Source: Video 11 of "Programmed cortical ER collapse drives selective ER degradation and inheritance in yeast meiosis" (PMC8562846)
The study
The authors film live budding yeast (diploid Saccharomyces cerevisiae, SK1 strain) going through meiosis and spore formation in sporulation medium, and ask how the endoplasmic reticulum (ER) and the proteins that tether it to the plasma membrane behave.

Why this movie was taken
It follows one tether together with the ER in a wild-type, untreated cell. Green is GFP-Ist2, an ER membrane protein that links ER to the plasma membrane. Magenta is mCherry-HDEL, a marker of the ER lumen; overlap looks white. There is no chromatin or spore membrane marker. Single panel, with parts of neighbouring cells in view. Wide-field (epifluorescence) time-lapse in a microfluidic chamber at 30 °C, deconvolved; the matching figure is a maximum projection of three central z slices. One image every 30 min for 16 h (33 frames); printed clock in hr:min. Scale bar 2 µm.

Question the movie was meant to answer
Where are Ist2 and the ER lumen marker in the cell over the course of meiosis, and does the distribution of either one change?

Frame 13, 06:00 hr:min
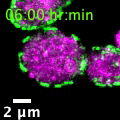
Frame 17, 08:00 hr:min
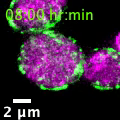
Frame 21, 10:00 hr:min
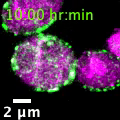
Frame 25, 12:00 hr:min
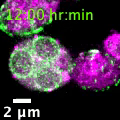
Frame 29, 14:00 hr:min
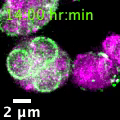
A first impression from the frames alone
Spore outlines carry Ist2 hours before the mother's Ist2 layer disappears. The frames show Ist2-lined compartments at 08:30 to 09:00, with bright mother patches still present at 11:00 and gone at 11:30. The rims brighten modestly at the loss and then stay nearly level. Inference: spores get Ist2 early, by inheriting a released fraction or by new synthesis, while a second pool is left on the mother cortex. If it is inherited, one tether is partitioned into kept and discarded pools.

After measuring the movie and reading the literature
Spores show Ist2 rims before mother loses hers
In three of three filmed yeast cells followed closely, developing spores already show the membrane tether Ist2 around their edges before the mother cell's own Ist2 patches vanish; whether that Ist2 is newly made or inherited was not tested.

When yeast sporulates, part of its cortical ER stays tethered to the mother's plasma membrane by proteins such as Ist2 and is destroyed when the mother vacuole bursts. The reader noticed Ist2 outlines on spores earlier than that. The missing tests come first: no movie follows Ist2 with a prospore membrane marker, and none separates old Ist2 from new.

Early rims are there. In the main movie a closed rim surrounds the left compartment at 08:30-09:00, separate from the mother patch outside it. With a fit to the arc facing the ascus centre, 2 of 3 compartments pass the pooled pre-spore floor at 08:30-09:00 and 3 of 3 at 11:00; one dips to the floor at 10:30. Mother patches vanish between 11:00 and 11:30. The description of later brightness fails: rims rise before the loss, and afterwards haze and clipping prevent measurement.

V7 is the stronger test, with chromatin and 10-min frames. In 7 of 7 spores from two asci, rim contrast is above the spore's own earlier floor in each of the last four frames before mother patches go. V10 agrees in 3 of 3 spores, narrowly. After the loss, the 7 V7 rims persist. A dip in the right ascus at its loss also occurs in the left ascus, which was not losing patches, so focus is the likely cause. One V10 position falls back into its floor. On balance the rims are probably inside the spores (inference), not mother ER trapped between prospore membranes.

Origin is open. V7 contrast is higher at the end than just before loss in 7 of 7 spores, and still so after multiplying by radius, although in two by less than 15%. That fits new synthesis. Against it, only 1 of 3 V10 spores rises, fading haze could raise contrast, and my unsporulated control proved too weak. A small inherited pool remains possible.

The paper displays but, in the text I read, does not discuss this. Fig. 2D at -30 min has faint outlines beside arrowed mother clusters, Fig. 2G ends with this cell's rimmed spores, and Fig. S2B repeats the picture for Tcb3. Fig. S4 shows resynthesis of Rtn1 in spores. Searches returned no paper on Ist2 in spores; only the source was opened. GFP-Scs2, a non-retained tether, lines spores as well, so this looks like ordinary rebuilding of cortical ER.

It is a real, modest case of a known kind, limited to the three closely followed Ist2 movies. A diploid with one GFP-tagged IST2 copy would decide: two bright and two dim spores would mean synthesis.

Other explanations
1. Inheritance: a diffuse or collapsed Ist2 fraction enclosed by the prospore membrane. Not excluded; about 35% as main source, and more likely as a small seed. For: faint internal green precedes rims. Against: rise after mother loss in V7, 7 of 7 (but V10 1 of 3).
2. Mother ER squeezed between prospore membranes: about 9%. Against: rims persist through mother patch loss in V7, 7 of 7. The direct test (a prospore marker with Ist2) does not exist in these movies.
3. Free GFP or autofluorescence: about 4%. Free GFP should be diffuse. No Ist2 blot appears, so not formally tested.
4. Projection or deconvolution outlines: about 3%. Main movie is a three-plane maximum projection, but Fig. 2D, the V10 cell, is stated to be a single plane and shows outlines.
5. Mother patch Ist2 moving into spores at lysis: about 5%. The step in the main movie suggests it; V7 rims are above floor before it in 7 of 7, and show no lasting jump.

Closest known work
PMC8562846 (source; the only paper opened): same images of Ist2 rims before and after lysis, mother pool lost, general ER resynthesis in spores for Rtn1. What is left as new: counts and timing of Ist2 rims in individual spores before loss; origin remains open.
PMC6711709 (search abstract only): exclusion and elimination of nuclear material in meiosis II; same logic, different cargo.
PMC7529410 (search abstract only): ESCRT-III and nuclear pore complex exclusion.
PMC3392263 (search abstract only): Ist2 recruits ER to the plasma membrane in growing cells; no sporulation.
PMC10890087 (search opening only): prospore membrane closure review.
Ist2 supply to buds by transported mRNA is from memory; search 36 did not return that paper, so it is only a lead.

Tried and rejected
My first draft used an unsporulated V7 cell as fading control (166 to 100) in a fixed box; the cell drifts and touches the field edge. A moved box gives p90 146 to 104 by frame 56, but a blob-tracked region that touches the edge and probably includes neighbours gives mean only 76.7 to 65.9. It shows no rise but is too weak to prove synthesis, so it is withdrawn as support. Drift estimates disagree as asci shrink.
Nucleus-centred maximum profile was dominated by patches; scale-bar and other-ascus 'nuclei' ignored. V4 numbers discarded because the scale bar was picked as nuclei. V2 cannot place Ist2 relative to the prospore membrane. GFP-Scs2 also lines spores (V16), so rims are not special to retained tethers. V10 fits used fixed seeds, and radii often hit the search limit.

